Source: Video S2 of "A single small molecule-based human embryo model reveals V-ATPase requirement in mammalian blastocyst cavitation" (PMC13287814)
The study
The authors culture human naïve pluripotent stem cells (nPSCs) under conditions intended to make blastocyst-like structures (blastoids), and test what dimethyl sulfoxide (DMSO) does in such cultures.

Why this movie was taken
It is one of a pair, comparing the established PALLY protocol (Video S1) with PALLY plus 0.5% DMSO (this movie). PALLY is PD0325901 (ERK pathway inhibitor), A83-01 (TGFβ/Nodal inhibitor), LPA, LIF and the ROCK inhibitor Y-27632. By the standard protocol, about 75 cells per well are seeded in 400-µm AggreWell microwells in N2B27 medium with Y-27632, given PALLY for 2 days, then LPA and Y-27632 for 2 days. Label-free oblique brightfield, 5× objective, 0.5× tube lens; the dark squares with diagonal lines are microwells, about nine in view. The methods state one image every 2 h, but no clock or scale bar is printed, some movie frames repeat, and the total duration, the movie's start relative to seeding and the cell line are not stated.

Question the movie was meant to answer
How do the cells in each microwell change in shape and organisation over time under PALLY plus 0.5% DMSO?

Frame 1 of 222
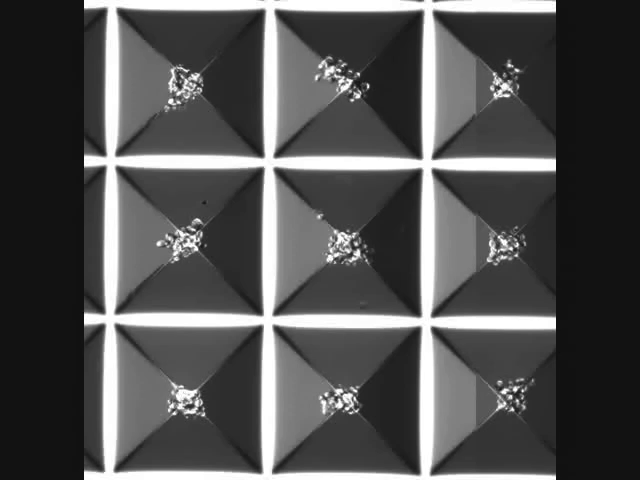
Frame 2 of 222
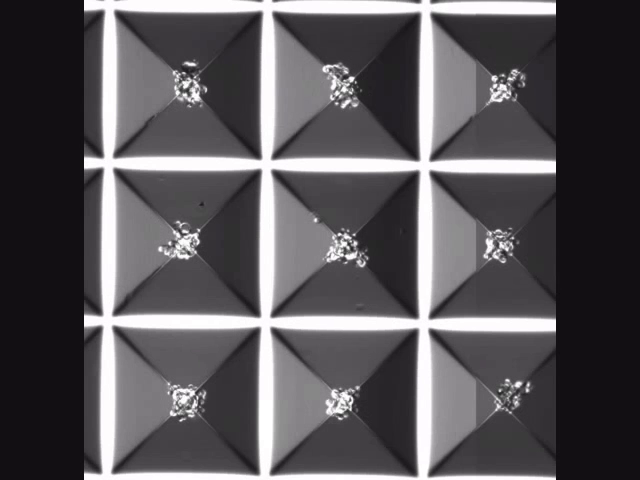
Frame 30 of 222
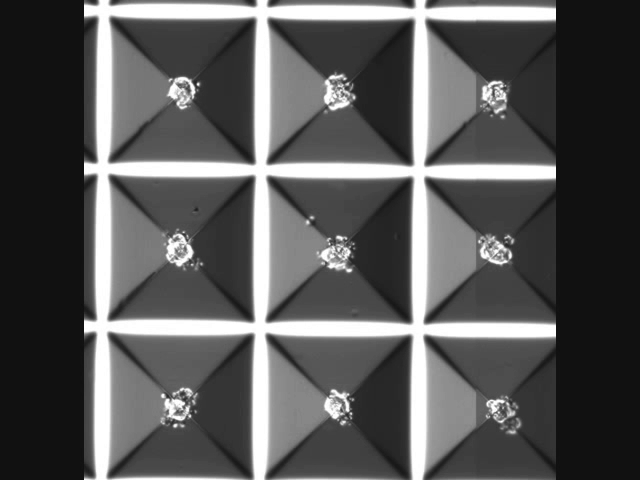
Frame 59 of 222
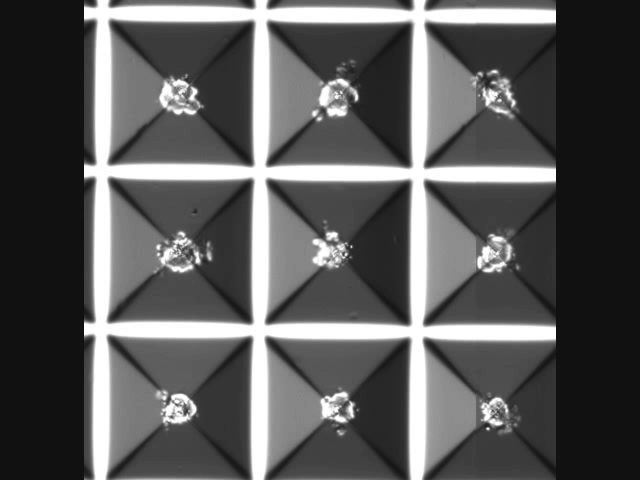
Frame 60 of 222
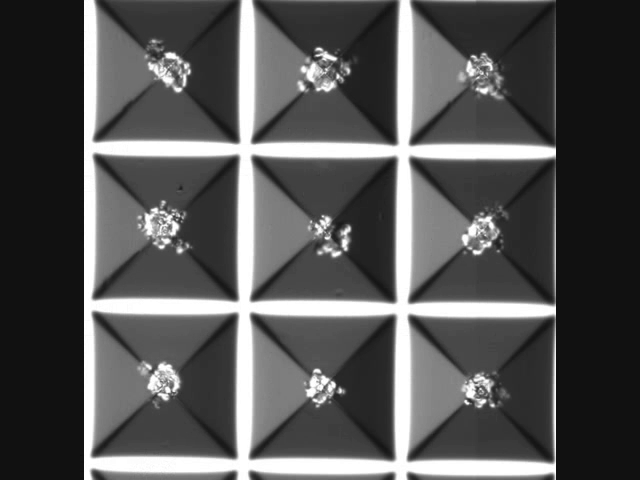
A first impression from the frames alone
The supplied PALLY-only file shows the same cells as this PALLY plus DMSO file. Recorded in the earlier notes: the file supplied as Video S1 matches this one well for well and image for image. The companion is not shown in these sheets, so this cannot be rechecked here. If correct, the pair contains no DMSO comparison, and even the condition of this footage is uncertain. An upload, download or labelling error is enough to explain it.

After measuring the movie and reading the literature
Control and DMSO videos show the same culture
The two supplied videos labelled as blastoid culture without and with added DMSO are the same recording of the same nine microwells in two video formats, so they cannot show what DMSO does.

What could not be tested comes first: I had no checksums, publisher-hosted files or microscope metadata, so the cause of what follows is inferred. What is seen is plain.

The two videos are meant to let a reader watch human naive stem cells build blastoids with the PALLY cocktail alone (S1) and with 0.5% DMSO added (S2). In the supplied files they show the same cells. The same nine clumps compact, bud and cavitate, ending by eye as six dominant cavities and three multi-cyst clusters.

The match is not a resemblance. Both files hold 222 frames and change image at the same 49 frame numbers. One fixed scale and shift lays S1 on S2 with correlation 0.9967-0.9995 in 222 of 222 frames, and the difference image is almost black. Because microwell walls alone keep correlation high (median 0.88 between successive images), I compared patches weighted to the cells. Each clump matches its namesake at 0.9956 or better in 369 of 369 well-times; different wells reach 0.66 at most, and the same well one image later has a median of 0.42. Dust, mosaic seam and stage jumps are shared. The paper's other two-condition pair, S4 and S5, gives 0.08-0.12 where S1 and S2 give 0.993-0.997.

The files are not byte copies: 640x480 against 1080x1080 with black bars. This argues against a local overwrite and for one time-lapse exported twice and labelled twice, though an archive or transcoding fault remains possible.

The paper does not mention shared footage. Its text cites both videos, with Fig. S3d, for the statement that both kinds of blastoid undergo the same compaction, cavitation and expansion. These videos cannot support that: they would look alike whatever DMSO does. Efficiency, size and lineage claims rest on other data in Fig. S3, whose day 0-6 stills differ between conditions. I recognised none of those wells in the movie, so the condition filmed stays unknown; nine wells of an unstated line cannot settle it.

The event is ordinary in kind. A survey of 20,621 papers regards simple duplication as most likely honest error (PMC4941872), and a published correction elsewhere replaced a saline-control video confused with the treated one (PMC9341042, seen in search). I found no correction here. The first reader's observation is confirmed and the cautious interpretation supported. The biological interest is low, but S1 and S2 should not be used as a DMSO comparison until the authors supply the missing movie and identify this one.

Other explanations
1. Two neighbouring fields or look-alike cultures: excluded (below 1%). Other wells in the same field reach 0.66 at most against 0.9956 or more for the same well, and dust, seam and stage jumps are shared.
2. Local copy or tool mix-up of one file: unlikely (about 5%); sizes, padding and gain differ, but transcoding inside the pipeline cannot be fully excluded.
3. Archive copy wrong, publisher site right: possible (about 6%), untestable here.
4. Deliberate reuse: no evidence either way; simple duplication is most likely honest error (PMC4941872).
5. Both conditions inside one field: contradicted by the legend, one condition per video.

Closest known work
PMC4941872 (opened), nearest paper opened: defines category I simple duplication as identical panels purporting to represent different conditions, most likely honest error; 3.8% of 20,621 screened papers had problematic figures. Same kind; it concerns figures, not movies.
PMC9341042 (not opened; its text was returned in search), closest case: supplementary video 9 of infected mice was mistakenly duplicated as video 10, the saline control, then corrected. Same: one clip stands for treated and control. Differs: journal, system, and it was acknowledged.
PMC13287814 (source, opened): does not mention it.
PMC8791832 (not opened; abstract): biological context only.
What is left as new: only the instance, this pair of videos in this paper.

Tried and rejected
Assigning the footage to a condition from Fig. S3c stills: no recognisable match by eye. Assigning it from cavitation frequency: nine wells, unknown line, subjective count. Source files on disk for checksums: the search gave no output. Opening MOESM15 by name: not in the list. Whole-field correlation as sole proof: rejected, because shared walls give a median of 0.88 between successive images; cluster-weighted patches with other-well controls used instead.

